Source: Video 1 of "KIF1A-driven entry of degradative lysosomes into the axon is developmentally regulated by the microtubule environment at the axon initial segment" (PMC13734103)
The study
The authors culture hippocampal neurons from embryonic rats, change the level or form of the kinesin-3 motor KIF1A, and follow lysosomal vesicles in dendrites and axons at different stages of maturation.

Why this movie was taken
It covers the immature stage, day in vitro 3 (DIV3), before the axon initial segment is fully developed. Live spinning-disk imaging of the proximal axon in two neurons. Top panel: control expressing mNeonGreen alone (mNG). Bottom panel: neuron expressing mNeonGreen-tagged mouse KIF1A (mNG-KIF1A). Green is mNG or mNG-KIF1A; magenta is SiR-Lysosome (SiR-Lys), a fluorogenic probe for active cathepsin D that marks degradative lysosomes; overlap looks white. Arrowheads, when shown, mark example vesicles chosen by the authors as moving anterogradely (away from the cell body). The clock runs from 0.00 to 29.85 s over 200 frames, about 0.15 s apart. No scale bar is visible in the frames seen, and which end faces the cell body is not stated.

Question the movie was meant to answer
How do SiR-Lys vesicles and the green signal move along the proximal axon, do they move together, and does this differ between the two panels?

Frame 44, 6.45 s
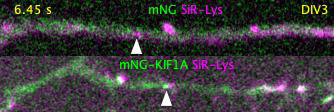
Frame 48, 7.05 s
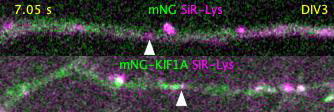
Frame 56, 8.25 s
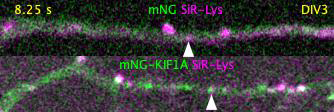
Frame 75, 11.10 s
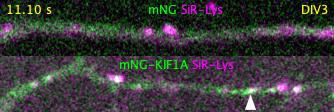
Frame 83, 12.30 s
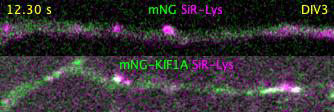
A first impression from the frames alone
A lysosome leaves a side process, waits at the junction, then turns outward along the main axon. Seen: an SiR-Lys lysosome is in the mouth of the side process at about 7.65-9.3 s, barely moves, then enters the axon and runs outward to the parked lysosome. Inference: if the process is a branch of this axon with plus ends out, travel out of it is minus-end-directed and travel along the axon is plus-end-directed, so the junction pause would be a dynein-to-kinesin or track switch, redistributing degradative lysosomes between branches without returning to the soma. Alternatives: the process is a crossing neurite, or the lysosome came into focus there.

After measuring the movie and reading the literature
A lysosome moves from side process into axon
In one young nerve cell, one digesting vesicle crept out of the mouth of a short side process for about a second and a half and then ran outward along the main axon; what moved it, and whether the process is a true axon branch, were not tested.

What was not tested comes first. Deciding the route and the motors needs EB comets for microtubule polarity, a membrane fill in a wider field for continuity, and dynein inhibition. None exists in these movies. Fig. 5a, the main figure for this experiment, was not available to view.

What is seen is one event in one neuron. In the mNG-KIF1A axon a bright SiR-Lys lysosome appears at the cropped top of a short process at the bend (frame 52) and creeps about 4 px toward the axon by frame 62. It then runs about 27 px in 0.9 s and meets the parked lysosome at frames 73-75. The 'wait' is a creep about ten times slower than the run. A similar spot leaves the far side of the parked lysosome at frames 80-84 and reaches x259 by frame 140, so it probably travelled on; identity there is inferred.

The process is probably part of the same cell: it joins the axon smoothly, nothing continues below the bend, and the spot shows no focus change. But only about 8 px of it is in view.

The motor switch cannot be judged. Green is raised at the lysosome during the creep, but not significantly in the run (p 0.07), and bright lysosomes in cells with mNG alone also show green, both in this movie and in media-5. I therefore do not claim KIF1A was on it.

The counts speak against a general outward turn. Of four lysosomes I followed out of side processes, one turned outward (this one), one in media-2 turned the opposite way to the arrowheads, so toward the cell body, and two in media-5 stayed at the junction. Media-3 showed no followed SiR exit; media-4 was checked only in mean images. Exit and junction holding repeat in 2 of 3 movies, including a cell without KIF1A overexpression; the outward turn does not repeat.

No text I read in the paper reports it; branch junctions get one Discussion sentence. The nearest paper opened is the C. elegans PLM branch point, where vesicle precursors return from the branch, and paused ones leave for the distal process. What remains new is the cargo and cell, seen once. It is a modest lead.

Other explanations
1) One plus-end-directed run out of a minor neurite or dendrite with plus ends facing the junction: about 25% as an alternative motor story for the same path. Nothing here separates it from a motor switch. 2) Crossing or touching neurite of another cell, or the lysosome coming into focus: about 12%. Against: no continuation below the bend, constant width. 3) The lysosome had entered the process earlier from this axon and came back: about 10%. No such entry is seen in frames 1-50; the weak signal in frames 11-12 fits a particle rounding the bend, but the crop hides the process. 4) The spot leaving the parked lysosome after frame 80 is a different lysosome: about 15%, for that later part only. 5) Drift or noise: not supported. These figures cover different parts of the claim and do not sum to 100%.

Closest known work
Nearest: PMC11234195 (opened). In C. elegans PLM neurons, synaptic-vesicle precursors return from the branch to the branch point, vesicles pause there, and paused ones leave into the branch, the distal process or toward the cell body. Same: arrival from the branch, junction pausing, exit into the distal process. Differs: cargo and organism, and fluxes were counted. What is left as new: one SiR-Lys (cathepsin-D-positive) lysosome followed through the whole route in a mammalian neuron. PMC13202839 (opened): dense-core vesicles circulate both ways in Drosophila axons; no branch turn in the passages read. PMC6133550 (opened): proposes that MAP7 at branch junctions makes organelles pause and switch tracks into branches; kinesin-1, opposite routing. PMC12772503 (abstract only): dense-core vesicle circulation. The source paper's reference 76 was not identified or opened.

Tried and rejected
Noise or drift. Focus entry. Crossing neurite. My first green null was contaminated by the parked lysosome and was replaced by a position-matched median. KIF1A already aboard before the turn: dropped as a claim, because mNG-only controls show green at bright lysosomes too. A left-arm crossing threshold flagged nothing although SiR tracks visibly pass there in a check, so it has no power and is not used. An apparent outward turn in media-5 was a lysosome arriving from the left part of the main axon.

